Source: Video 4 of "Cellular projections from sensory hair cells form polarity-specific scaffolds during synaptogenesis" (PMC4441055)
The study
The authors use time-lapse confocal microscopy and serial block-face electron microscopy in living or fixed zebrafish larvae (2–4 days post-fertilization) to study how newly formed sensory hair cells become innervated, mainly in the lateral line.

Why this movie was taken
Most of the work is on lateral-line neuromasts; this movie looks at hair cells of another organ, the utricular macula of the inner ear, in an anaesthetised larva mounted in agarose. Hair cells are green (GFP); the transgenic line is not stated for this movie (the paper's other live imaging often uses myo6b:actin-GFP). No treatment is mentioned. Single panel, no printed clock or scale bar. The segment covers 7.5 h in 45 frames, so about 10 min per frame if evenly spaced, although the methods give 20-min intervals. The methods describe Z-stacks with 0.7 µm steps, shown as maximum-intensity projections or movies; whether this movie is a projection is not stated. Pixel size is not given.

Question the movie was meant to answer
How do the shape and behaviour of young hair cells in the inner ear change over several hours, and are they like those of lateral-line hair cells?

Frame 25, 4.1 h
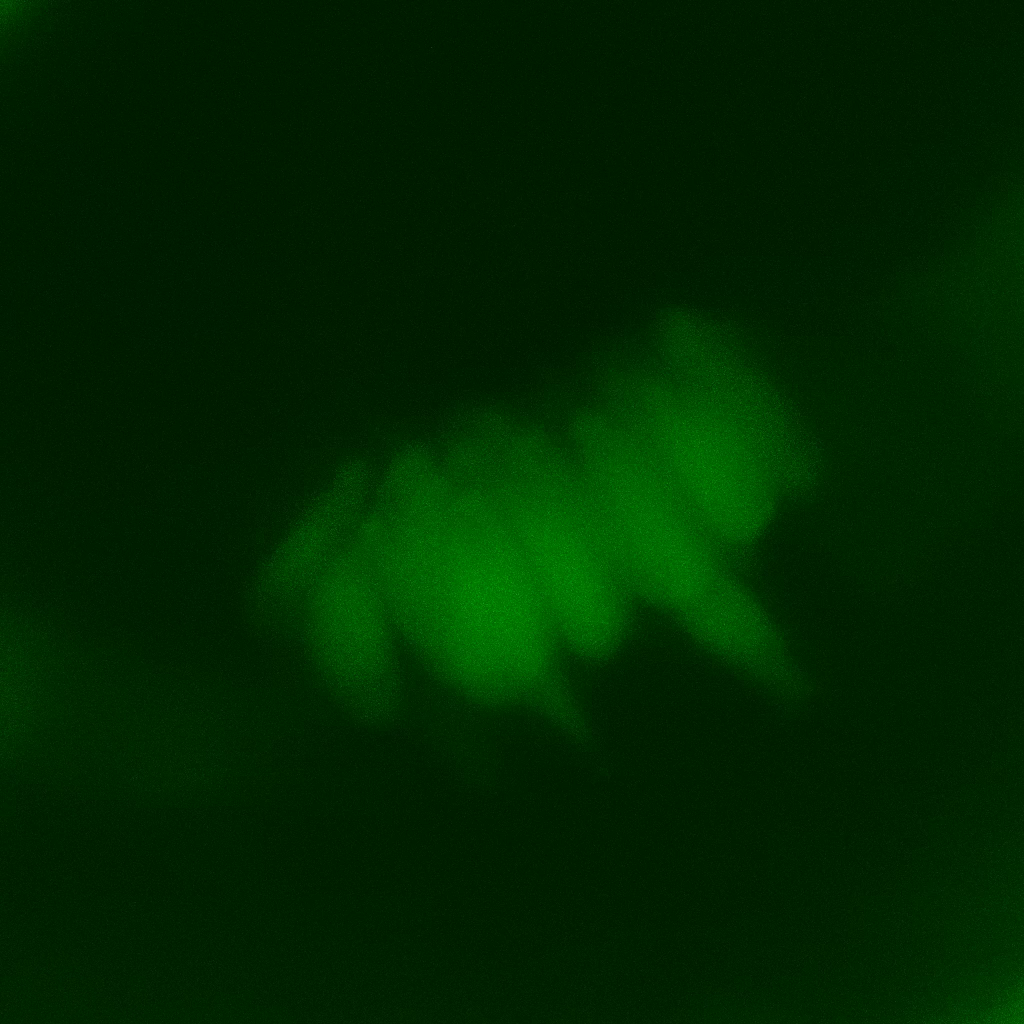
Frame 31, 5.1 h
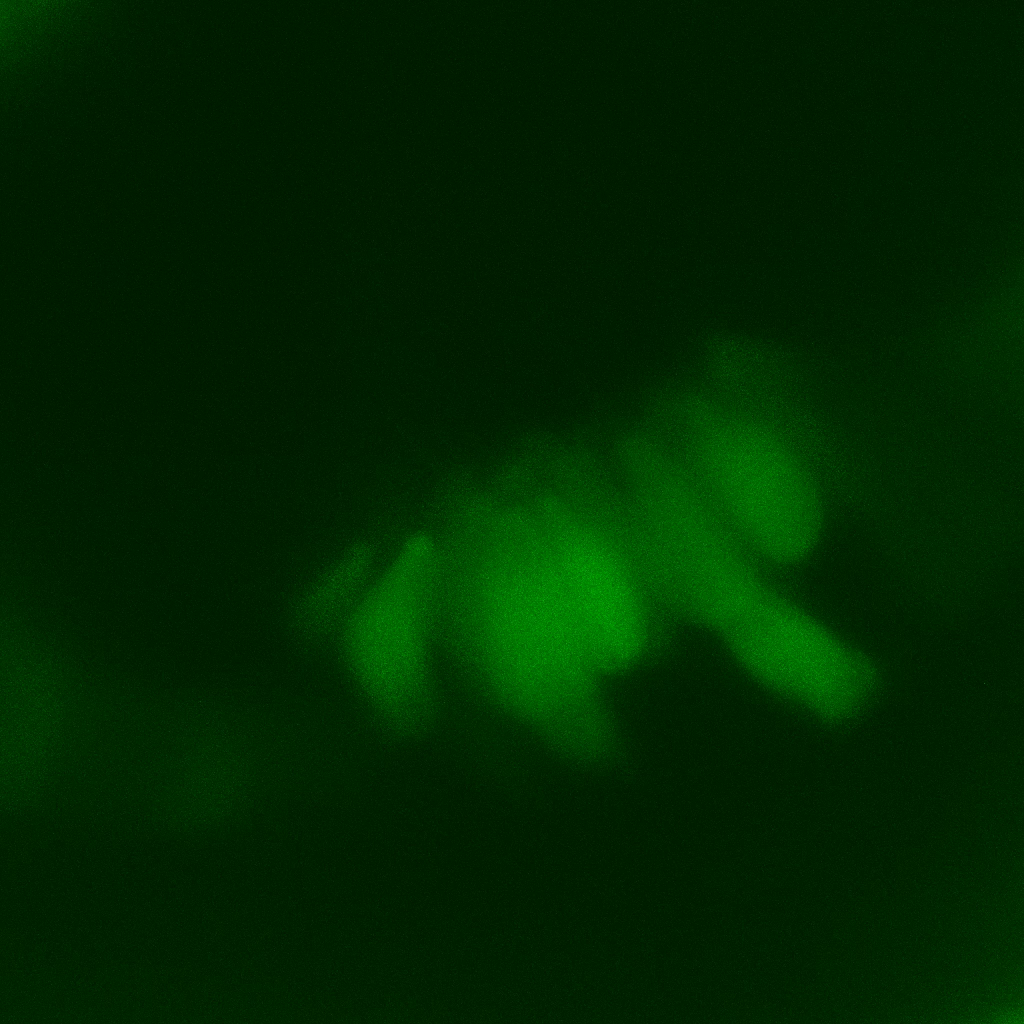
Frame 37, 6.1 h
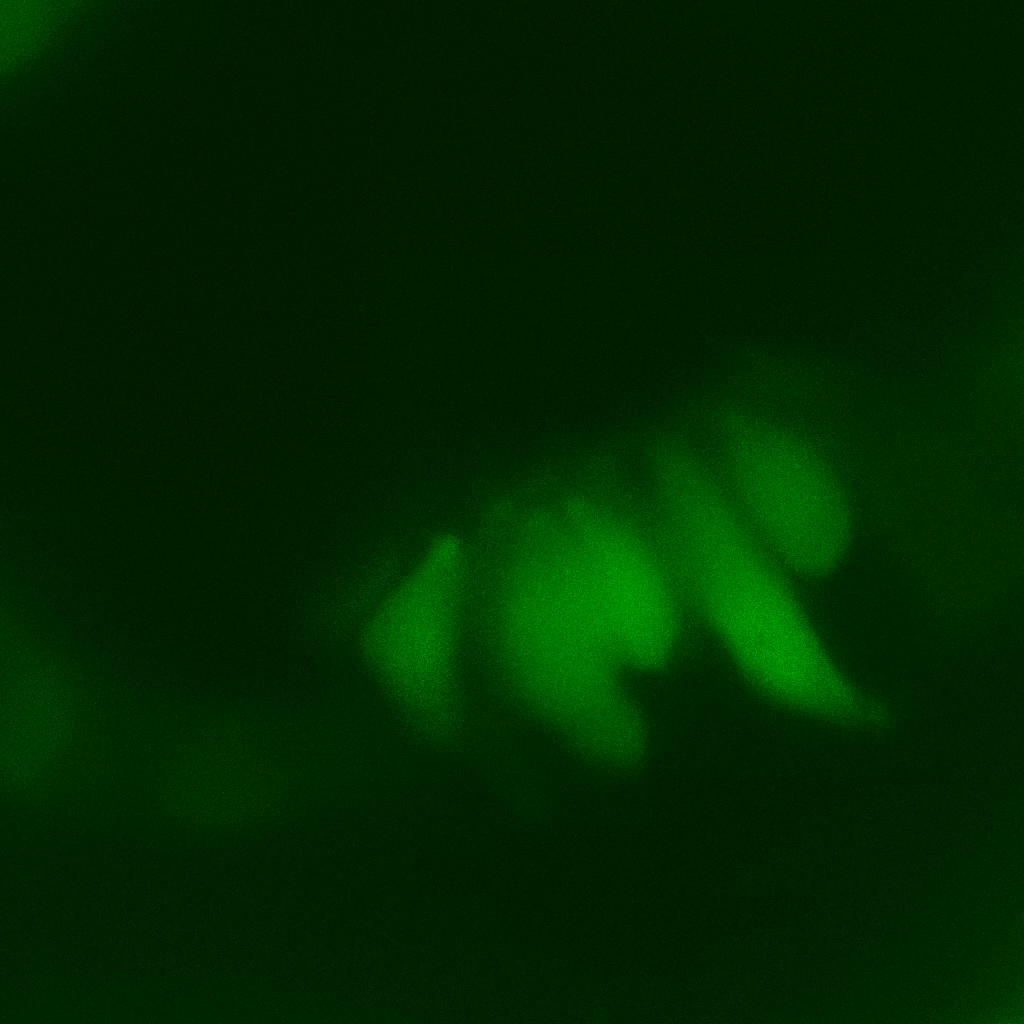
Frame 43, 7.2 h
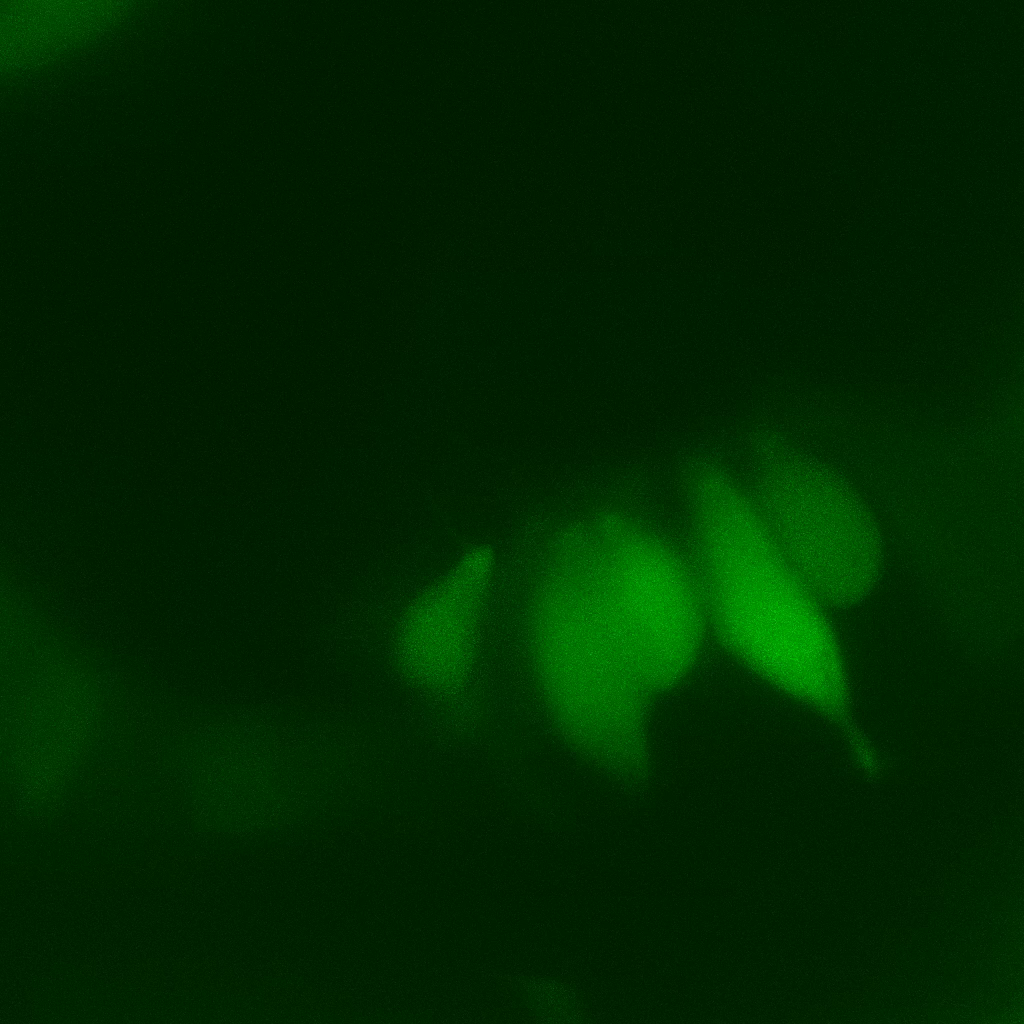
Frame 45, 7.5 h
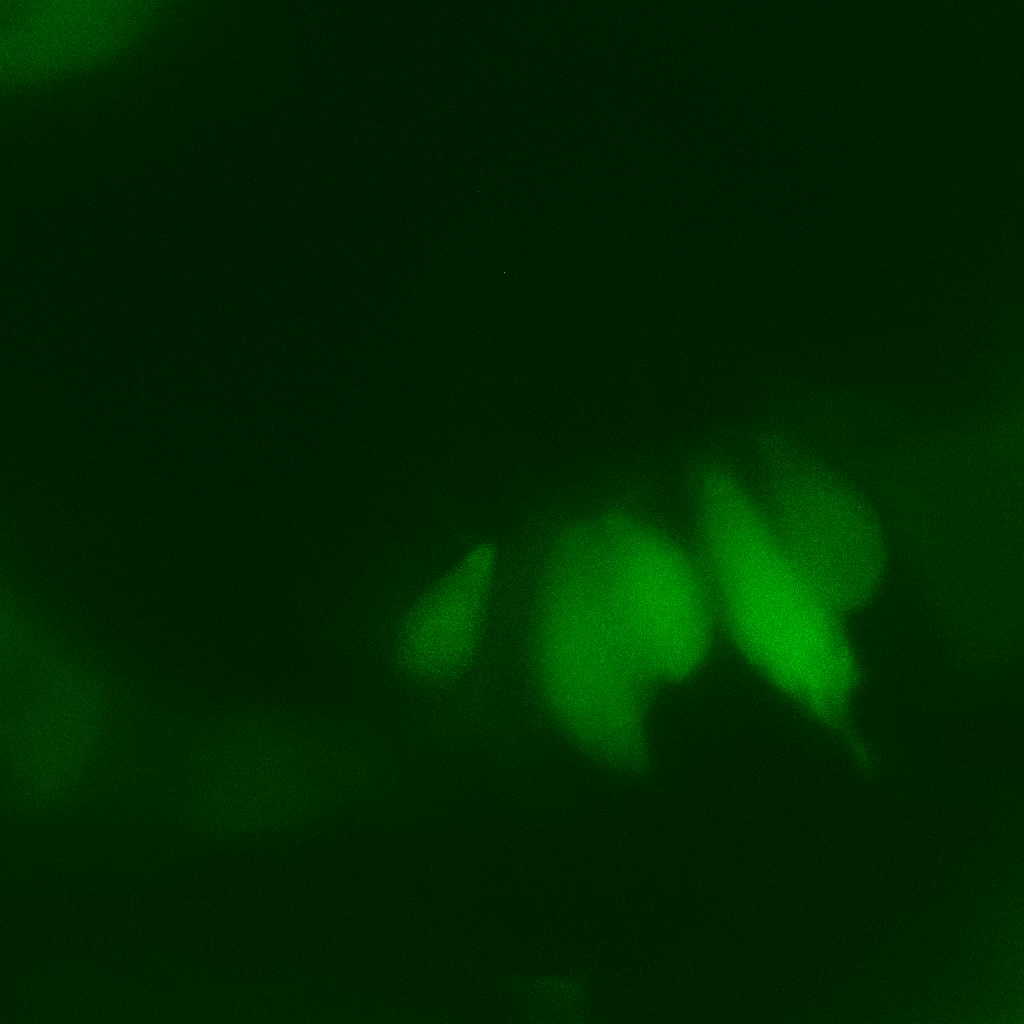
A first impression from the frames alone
The basal shoulder seems to switch flanks as the outlet of the fine process moves. In the frames, at 5.6-6.0 h a shoulder or corner bulges on the flank facing the middle cells, while the fine tail leaves from the opposite corner. At 7.0 h the bulge and brief point lie on the flank facing the smooth end neighbour, and the neck leaves from the deeper corner. At 7.5 h small irregular points are again present on the shoulder. Inference: two protrusive sites may compete at one base, with the dominant one switching. That would produce a sideways tip jump without a swing of the whole process, and would be a way to sample several directions. It offers an alternative to the swinging tip in the notes.

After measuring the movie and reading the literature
Hair-cell base reshapes, but no proven site switch
In one young zebrafish inner-ear hair cell, a small bulge shows on one side of the base and about an hour later on the other, but neither bulge becomes the cell's thin process, which stays at the deep end of the base and changes direction there by turning or by swapping closely spaced tips.

What the movie cannot test comes first: it has no 3D stack, no nerve label and about 10 min between frames, so cause and continuity are open. All numbers come from one cell.

A young utricular hair cell pushes a thin process from its base. The first reader saw a bulge change flanks and proposed two competing sites with a switch of dominance.

The bulges are real. A corner faces the middle cells in frames 34-36 and is a clear secondary peak of the outline in frame 36. A short point faces the end neighbour in frame 42. It is gone in 43-44, and small irregularities return in 45.

The flank-to-flank switch is not supported. Neither of the two shoulders becomes a tail. The tail lies between their directions in all 12 frames from 34 to 45 (threshold 46). It changes direction, from 39 to 68 degrees over frames 36-45, of which tissue rotation explains about 5. The sign of this turn holds in all 24 combinations of origin and threshold, but its size ranges from 13 to 49 degrees, and is 14-20 with an image-fixed origin.

How the tail changes direction is unclear. At a low threshold the turn is gradual, 9 degrees per frame or less. At a higher one it jumps 21 degrees between frames 37 and 38, because the outer tip is then a dim separate blob. The tip is weakly forked in 3 of 12 frames (36, 38, 39), the outer prong is gone by 40-41, and the later tail lies near the inner direction. The tail also shortens by about 20 pixels in 40-41. One turning tail and exchange between close prongs at the same corner therefore fit about equally well. The tip is not anchored: it moves 54 pixels in the image and 61 relative to neighbours. The target also brightens as other cells leave view, so section changes may alter the visible shoulders.

Videos 2, 3 and 6 all show bases with several points, but none shows a clear handover between flanks. The polar test detects several peaks in only 3 of 8 frames of Video 6, so its silence elsewhere is weak evidence.

The paper already reports branched projections that extend and retract from the same two or three sites on each soma, says utricular ones behave alike and draws a forked tip. No figure shows this cell. Later work finds the projections dispensable for selective wiring. What is left as new is a description of one cell, so interest is low.

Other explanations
1. Optical-section or tilt change as the main cause (about 14%; likely contributes). For: target brightens, other cells leave view, and whether the movie is a projection is not stated. Against: the end neighbour stays steady and sharp in 34-42. Not excluded, because no z-stack is available.
2. Two sites on opposite flanks with dominance switching, as the first reader wrote (about 6%). For: shoulders do appear on opposite flanks at different times; 2-3 sites per soma are reported. Against: 0 of 2 shoulder sites ever carries a tail, and the outlet does not move to a former shoulder. The polar test is only moderately sensitive: on Video 6, where the eye sees several processes, it finds two or more separate peaks in 3 of 8 frames (18, 22, 23).
The narrower idea of two close prongs exchanging at one corner is kept inside the best explanation (b).

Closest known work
Nearest: PMC4441055 (source, opened in passages, all figures viewed). Same: dynamic, branched basal projections from two or three sites, including the utricle movie. Left as new: only the description of one cell's shoulder and outlet changes.
PMC6067750 (opened in passages): lateral-line basal projections are dispensable for polarity-selective innervation; they suggest a larger cell surface during search, close to the 'sampling' idea. No outlet dynamics in the passages read.
PMC5997450 (opened in passages): 5-15 h hair cells extend dynamic basal projections; no site switching in the passages read.
PMC6584357 (not opened, abstract opening): two transient basal protrusions in spinal neurons, similar only in form.
Five searches showed nothing on switching of basal outlets; a limited search.

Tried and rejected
My earlier reading that the tail turns smoothly (9 deg or less per frame) around a rooted tip was dropped: the step size depends on threshold and origin, and the tip moves in both reference frames. Phase correlation for drift stuck near 0 or 11 px and was replaced by template tracking. Watershed leaked into the end neighbour in frames 39 and 42-45, so flank widths were not used. The first polar scan (0-140 deg) missed the right-flank point in 42; widening it recovered the point. Continuity of the bulb-ended process of frames 8-21 with the late tail was not proved. No micrometre values, because there is no scale.

